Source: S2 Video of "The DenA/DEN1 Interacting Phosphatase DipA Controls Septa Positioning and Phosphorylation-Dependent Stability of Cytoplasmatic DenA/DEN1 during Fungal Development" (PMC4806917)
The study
The authors work with the mould Aspergillus nidulans. DenA removes the ubiquitin-like protein Nedd8 from other proteins. They study what controls the amount of DenA in the cell during growth and development, and whether DipA has a part in it.

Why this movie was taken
It is a bimolecular fluorescence complementation (BiFC) experiment in living hyphae. DenA carries the N-terminal half of YFP and DipA the C-terminal half, in a strain lacking its own denA gene. Yellow fluorescence, shown in green, is expected where the two halves are brought together. Red is RFP fused to histone H2A and marks nuclei. The caption lists no membrane stain for this movie, so septa (cross walls) are not labelled. Single panel; 72 frames according to the caption, on average 3.2 s apart (a little under 4 min), played at 10 frames/s. No clock is printed. Scale bar 5 µm.

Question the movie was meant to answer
Where in the hypha is the DenA-DipA BiFC signal relative to the nuclei, and what does it do over time?

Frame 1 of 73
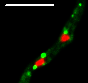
The filament is a hypha of *Aspergillus nidulans*, a tube-shaped cell in which several nuclei share one cytoplasm. In fungi, as in other eukaryotes, Nedd8 attached to cullins activates ubiquitin ligases that mark proteins for destruction. The COP9 signalosome strips Nedd8 off cullins; DenA is a second deneddylase, whose own targets may be cullins or other proteins (PMC3567183), so its amount could affect which proteins survive. A phosphatase like DipA could tune DenA by removing phosphates, but only if the two meet. The split YFP tests that: it fluoresces where DenA and DipA bring its halves together. Because reassembled YFP is generally very stable, the signal shows where complexes have formed or been carried, not each binding and release.

Two nuclei, marked by histone H2A, lie about 3.5 µm apart. DenA-DipA complexes are already concentrated outside the chromatin, in compact bodies up to about half a micrometre across. One body touches the upper nucleus, and two bright ones plus a fainter one flank the lower nucleus. Smaller spots lie farther along the hypha, and a weak signal fills the cytoplasm. The bodies could be attached to the nuclear envelope, carried on organelles, or simply crowded beside nuclei in a narrow tube. Their movement relative to the nuclei should help separate these possibilities.

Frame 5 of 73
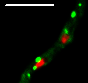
DenA-DipA complexes sit on bodies that stay put for seconds and then shift abruptly, which suggests movable carriers rather than fixed sites on the nucleus. The largest body beside the lower nucleus holds its place for about 10 s. Within a single 3 s step it then moves roughly 0.7 µm along the nuclear flank, still touching or overlapping the chromatin, while the nucleus and the body at its other end barely move. A short pull by a motor, or release from a tether, would fit; free diffusion is less likely for so large a body after such a pause, though not excluded.

Beyond the upper nucleus, a body over half a micrometre long appears within one step and then stays nearly still. New YFP usually takes minutes to mature, so it probably arrived preformed, along the hypha or from outside the focal plane. The upper nucleus dims and changes outline while its attached body weakens. The lower nucleus stays bright, so rotation or a local focus change is likelier than bleaching or dissociation of the complex.

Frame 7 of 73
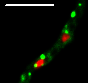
The DenA-DipA bodies move one at a time, so each is probably handled separately. The largest body beside the lower nucleus shifts about 0.5 µm toward the upper nucleus within one step, then stays nearly still. Only after that does the smaller body at the nucleus's other end move, by about 0.3 µm, and it now overlaps the chromatin more in projection. A rigidly rotating nucleus would have carried both together, and streaming should also have moved the large body beyond the upper nucleus, which barely shifts. Brief motor pulls or changing tethers fit better, though the movie shows neither.

A fainter pocket next to the lower nucleus's chromatin has little H2A and almost no BiFC signal; it may be the nucleolus, with the complex kept outside. The weaker signal beside the upper nucleus tightens into a spot with a second one farther out, and a patch brightens beyond the lower nucleus. Clustering or movement into focus could explain both.

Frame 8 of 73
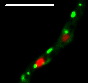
The largest DenA-DipA body leaves the lower nucleus, so its contact with the nucleus was temporary. In one step its centre moves about 0.9 µm toward the upper nucleus, opening a gap of roughly half a micrometre from the chromatin. This continues the direction of its last shift, while the nucleus, the body at its other end and the large body beyond the upper nucleus hardly move. Directed transport along a cytoskeletal track is therefore likelier than streaming, at an average of about 0.3 µm/s. The body, round before, is now stretched along the hypha, as if pulled or squeezed as it moves, although movement during a long exposure (about 1 s in the sister movies) could also smear it.

The smaller body now overlaps the chromatin less, so its earlier inward shift was probably jitter rather than entry into the nucleus. The second spot near the upper nucleus has faded into diffuse signal, which weakens the idea of stable clustering there.

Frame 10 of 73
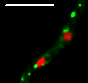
The largest DenA-DipA body stops being visible as a compact body between the two nuclei, probably because its carrier left the focal plane. It vanishes within one step, while the body at the lower nucleus and the large one beyond the upper nucleus stay bright, so bleaching is unlikely. A faint patch briefly appears about 0.9 µm farther toward the upper nucleus, as expected if the body kept its course and speed while going out of focus. Rapid dispersal could also explain the loss and the weak haze now between the nuclei.

The upper nucleus's chromatin brightens again, which supports the earlier reading of rotation or focus change. Its BiFC signal spreads from a spot into a cap along the chromatin edge, perhaps because a different side is now seen. At the lower nucleus, weak BiFC signal curves around the H2A-poor pocket, which strengthens the case for a nucleolus, with complexes outside it, possibly along the nuclear envelope.

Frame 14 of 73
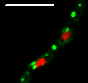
The largest DenA-DipA body probably returns to the focal plane and then reverses course, so its carrier can move both ways along the hypha. A bright, round body of similar size appears within one step near the upper nucleus, on the path of the lost one. Re-forming from haze within seconds is less likely, so the dispersal idea weakens, though this could be another body. It pauses for about one step, then moves roughly 0.5 µm back toward the lower nucleus, faster in the last step. A fainter body that touched it stays behind and fades, so the two were not firmly joined. Opposing motors or a relaxing tether could explain the reversal; at about 0.1 µm/s, passive movement also remains possible.

In the last step, an elongated body appears beside the stable one at the lower nucleus, probably delivered or brought into focus. Weak BiFC signal partly surrounds the upper nucleus's chromatin with a dark gap between, again consistent with complexes outside the nucleus.

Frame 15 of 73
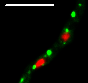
The largest DenA-DipA body keeps heading back toward the lower nucleus and speeds up, which favours active transport over a relaxing tether that should slow as it slackens. It moves about 0.7 µm in one step (at least 0.2 µm/s), stays round and bright, and now lies just off the nuclear end with the H2A-poor pocket. The body at that nucleus's other end and the large one beyond the upper nucleus hardly move, so bulk streaming is again unlikely. A faint spot ahead of it shifts only about 0.2 µm the same way, perhaps nudged by it. In *Aspergillus*, early endosomes usually run several times faster, so this carrier may be something else or move in short bursts.

The elongated body beside the lower nucleus is gone after a single frame, so it was passing by or briefly in focus, not docked. At the upper nucleus, the cap of complexes tightens into a spot again, so that cap was not a lasting coat on the envelope.

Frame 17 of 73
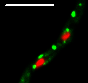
The largest DenA-DipA body reverses again, so its carrier switches direction within seconds and makes little net progress. In one step it moves about 0.6 µm back toward the upper nucleus, nearly undoing its last run, then shifts only about 0.1 µm. The other large bodies hardly move, so streaming remains unlikely. Opposing motors on a microtubule would fit, but a freely moving body rebounding in a narrow tube could also do this. I leaned too heavily on its brief acceleration as evidence for active transport.

Meanwhile another elongated body, about 0.6 µm long, appears within one step along the flank of the lower nucleus. The large body is visible elsewhere, so this is a separate one, probably carried in or brought into focus. The streak farther down the hypha fades, but a link between the two cannot be traced.

Weak BiFC spots now line both sides of the H2A-poor pocket, again suggesting that complexes stay outside the nucleus, perhaps along its envelope.

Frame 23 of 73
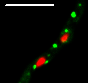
The largest DenA-DipA body has come to rest between the nuclei, probably held by a tether or wedged in crowded cytoplasm. After its back-and-forth runs it stays within about 0.2 µm for roughly 19 s, which makes the freely rebounding body I suggested less likely. Stop-and-go motor transport with docking fits better, though no track or anchor is labelled.

The elongated body at the lower nucleus does not dock. It rounds up, moves about 0.35 µm along the flank toward the large body, and is gone one step later. The large body shows a brief haze on that side but no lasting growth, so loss from focus is likelier than fusion.

Across that nucleus, weak signal gathers into a compact body at the chromatin edge that persists for about 10 s, by local clustering or arrival into focus. The upper nucleus drifts about 0.2 µm toward the lower one and its outer spot follows part of the way, as expected if that spot is loosely attached to the nucleus.

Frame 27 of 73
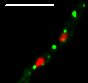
The larger DenA-DipA bodies stay parked for another 13 s or so while smaller ones keep moving, so the cytoplasm remains active and holding is selective. The large body between the nuclei shifts only about 0.15 µm, bringing its rest to roughly half a minute. The one beyond the upper nucleus also stays, but becomes notched and tapered. It may be a cluster of smaller bodies, or one body turning.

A small body farther along the hypha moves about 0.3 µm away from the nuclei, pauses, then returns a similar distance along the opposite side: another reversal without sustained travel.

At the lower nucleus, the compact flank body dims and slips about 0.4 µm along the chromatin edge, away from the H2A-poor pocket, while the nucleus barely moves. It is therefore not fixed at one envelope site; its dimming could be loss from focus. The upper nucleus's outer spot now touches the chromatin and shifts with it, which strengthens the case for a loose attachment there.

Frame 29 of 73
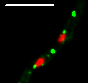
The largest DenA-DipA body breaks its half-minute rest, so whatever held it was reversible. In one step it runs about 0.9 µm toward the lower nucleus (an average of at least 0.25 µm/s), then returns about 0.5 µm in the next. The bodies at the lower nucleus's far end and beyond the upper nucleus barely move, so this remains an individual movement. A long hold followed by a quick run and reversal fits a carrier engaging opposing motors, or a tether that gives and recoils.

At the turning point it covers the faint spot near the H2A-poor pocket and looks larger. The faint spot is visible again when the body withdraws, so they probably overlapped or touched without fusing, though a transient exchange of material cannot be excluded.

The upper nucleus moves about 0.15 µm further toward the lower one, and its outer spot keeps contact, supporting attachment there. The small body farther along the hypha vanishes in one step, probably by leaving the focal plane or the view.

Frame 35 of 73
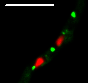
The upper nucleus moves without carrying its DenA-DipA spot along, so that attachment is looser than I argued, or absent. The chromatin wavers in place for about 16 s, then in the last step moves roughly 0.35 µm toward the lower nucleus and becomes narrower. Its outer spot shifts only about 0.1 µm, opening a gap, after dimming over the preceding steps. A brief pull on the nucleus by microtubule motors would fit, but rotation could also narrow the chromatin. A spot on unlabelled envelope or a slack tether could still lag this way.

The large body between the nuclei is parked again, jittering within about 0.2 µm for some 19 s. It does not retreat as the nucleus approaches, so streaming or direct pushing is unlikely.

At the lower nucleus, the chromatin tapers toward the body at its far end, which moves about 0.2 µm outward yet keeps contact. This body may be anchored to the envelope, unlike the flank spot, which fades into weak signal.

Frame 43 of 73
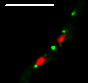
DenA-DipA bodies at the nuclear ends now follow the chromatin, which strengthens the case for tethering to the nuclear envelope. The upper nucleus first stretches until its chromatin almost touches the large body between the nuclei, then draws back about 0.4 µm. Its outer spot shifts about 0.2 µm the same way and brightens, and a faint spot at its other end tracks the retreating chromatin edge. My doubt about the outer spot's attachment was therefore too strong; a slack tether fits better. At the lower nucleus, the tapered chromatin tip shortens and its body comes in with it by about 0.3 µm. Pulling at the envelope, perhaps by microtubules, could explain this, though neither is labelled.

The large body between the nuclei stays parked. The one beyond the upper nucleus, stable for about two minutes, shrinks within two steps to a small, dimmer remnant. Part of a cluster may have left, or its carrier may be leaving focus; bleaching is unlikely while the parked body stays bright.

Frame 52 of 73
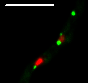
The largest DenA-DipA body ends its rest and crosses from one nucleus to the other, so its carrier can cover real distance, despite my earlier remark about little net progress. It first shifts about 0.25 µm toward the upper nucleus, then runs about 1.2 µm toward the lower one in two steps, briefly drawn out into a two-lobed shape, and rounds up beside the chromatin. It reverses and travels about 2 µm in roughly 16 s, fastest at about 0.3 µm/s in one step, overlaps the upper nucleus's chromatin, then slips back to its edge. Motor transport with transient nuclear contacts fits best; the overlap looks like passing over or under, not entry.

The lower nucleus's chromatin stretches toward the body as it approaches and shortens after it leaves, perhaps a shared pull or coincidence. Its far-end body keeps contact, again consistent with tethering.

The dimmed body beyond the upper nucleus almost vanishes, then regains its brightness at the same site within about 20 s, which favours refocusing over lasting departure, though a new arrival is possible. The upper nucleus loses about half its H2A signal and the lower about a fifth, so some shared bleaching probably adds to a focus change or rotation of the upper one.

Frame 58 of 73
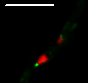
The largest DenA-DipA body runs from the upper nucleus to the lower one and turns back, which strengthens the case for a motor-driven carrier and weakens that for simple confinement. It covers about 1.7 µm in two steps (nearly 0.3 µm/s), slows beside the chromatin, then reverses by about 0.6 µm. One step later a rod almost 1 µm long lies along the upper nucleus's flank. If this is the same body, it has completed a round trip, with about 2 µm in the last step (about 0.6 µm/s). That is still below the roughly 1.7 µm/s runs of peroxisomes that ride early endosomes in this fungus (PMC9882315), although averaging over a step hides pauses. The rod could be a drawn-out carrier, or a round one blurred by fast movement during the exposure. It then vanishes, and a faint patch farther along suggests it ran on out of focus.

The body beyond the upper nucleus fades and creeps outward over several steps, jumps outward by a further 0.6 µm as the rod appears, and is then gone, so local flow is not excluded, though the nuclei barely follow.

Finally the lower nucleus shifts about 0.3 µm toward the upper one, which stays put. Its chromatin broadens, and its far-end body follows by about 0.25 µm, again supporting a tether.

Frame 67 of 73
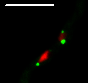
A large DenA-DipA body passes the upper nucleus and settles against its inner end, so carriers can travel past a nucleus and then pause on it. The body appears within one step beside that nucleus; in the next it lies nearly 1.7 µm farther toward the lower nucleus, an average of at least 0.5 µm/s if it is the same body. It pauses just beyond the chromatin for about 6 s, turns back more slowly, and touches the chromatin for about 10 s. The nucleus shifts slightly the opposite way during the fast run, so streaming is unlikely. Motor transport followed by a temporary hold fits best. The lost largest body probably returned, but the one formerly beyond the upper nucleus is also missing, so identity is uncertain.

The upper nucleus's outer spot moves outward by about 0.5 µm while the chromatin moves about 0.3 µm the same way, again supporting a tether. The lower nucleus's chromatin narrows and stretches until its tip reaches a faint spot across the H2A-poor pocket, while its far-end body ends within about 0.1 µm of where it began. Pulling at the envelope or rotation of the nucleus could explain this.

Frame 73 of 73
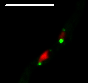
The large DenA-DipA body stays docked at the inner end of the upper nucleus, bringing their contact to about half a minute, so the hold outlasts a chance passing. It shifts only about 0.2 µm and stays against the chromatin edge, while the chromatin and the outer spot each move about 0.2 µm outward and the spot dims. The chromatin between the two looks slightly narrower, as expected if the nucleus turns or is stretched, although its H2A signal is now faint and neither force nor envelope is visible.

At the lower nucleus, the far-end body moves about 0.2 µm sideways and dims in the last step, still meeting the tapered chromatin tip, which again favours a tether. A link to the spindle pole body, where microtubules attach to fungal nuclei, is possible but a guess.

Through the movie, compact complexes remain outside the chromatin, some keeping to nuclear ends while at least one large body shuttles and docks reversibly. BiFC cannot show whether DipA dephosphorylates DenA there.

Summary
DenA removes Nedd8 from proteins, and DipA could modify DenA only where the two meet. BiFC places DenA-DipA complexes mainly in compact cytoplasmic bodies up to about half a micrometre wide, plus weak diffuse signal. One large body leaves the lower nucleus at about 22 s, drops from view, and is probably the body that returns at 32 s and reverses at 42–51 s. It then parks between the nuclei until about 83 s, makes a quick excursion, and parks again beyond 134 s. By 163 s it has crossed to the upper nucleus, and by about 179 s it has probably made another round trip. A large body, probably the same one, reappears at about 186 s and docks at the upper nucleus from about 202 s until the end (230 s). Motor transport with reversible holding fits best, though no track is labelled. Smaller bodies keep to the nuclear ends. The nuclei change shape and end about 0.7 µm closer together, almost entirely because the lower one moves. Diffuse signal falls at least sixfold; it also falls in both sister movies, so bleaching is probable, although focus changes or dissociation could contribute.

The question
The movie answers it partly. DenA-DipA complexes lie outside the chromatin, often touching it: frames 1, 23, 43 and 73 show bodies at nuclear ends, and frame 23 shows others well away from nuclei. Elsewhere DenA-GFP was seen in nuclei and beside septa too (PMC3567183), so this pattern describes the complex, not all DenA. Over time some bodies follow a nucleus, while at least one large body shuttles, pauses and docks (frames 8, 14–17, 29, 52, 58, 67–73). Brief overlap with chromatin looks like passage above or below it; weak spots also overlap the upper nucleus's inner edge on and off in frames 20–28. Without an envelope marker or depth, attachment to the nucleus, or complexes just inside it, cannot be settled. Lost bodies may have left focus. Septa are unlabelled here; in the membrane-stained sister movie bodies also lie near a septum. Stable BiFC does not report binding, release or DipA activity.

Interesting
1. A body at the lower nucleus's far end moves about 0.6 µm as that nucleus shifts about 0.7 µm (frames 1–73). It may be tethered to the envelope, perhaps near the spindle pole body. Confidence: moderate for tethering, low for the site. Test: image with pole-body and nuclear-pore markers, in 3D.

2. A large body reverses, parks and docks, usually reaching about 0.3 µm/s and at least 0.5 µm/s in one step if the body in frames 59 and 60 is the same. It may ride an organelle using opposing motors, or be a protein cluster held by BiFC. In the MitoTracker sister movie, a body travels over 3.5 µm in about 22 s, and bodies show no consistent overlap with mitochondria, which are therefore unlikely carriers. Confidence: moderate for active transport, low for carrier identity. Test: co-image endosome and peroxisome markers; depolymerise microtubules or actin; use dynein and kinesin mutants; repeat with full-length fluorescent DenA and DipA.

3. The lower nucleus's H2A-poor pocket excludes complexes, and its chromatin later stretches while its end body stays in contact (frames 10, 67, 73). The pocket may be a nucleolus, and the stretching may be a pull on the envelope. Confidence: moderate for the pocket, low for pulling, since rotation could look similar. Test: nucleolar and envelope markers, with microtubule disruption.

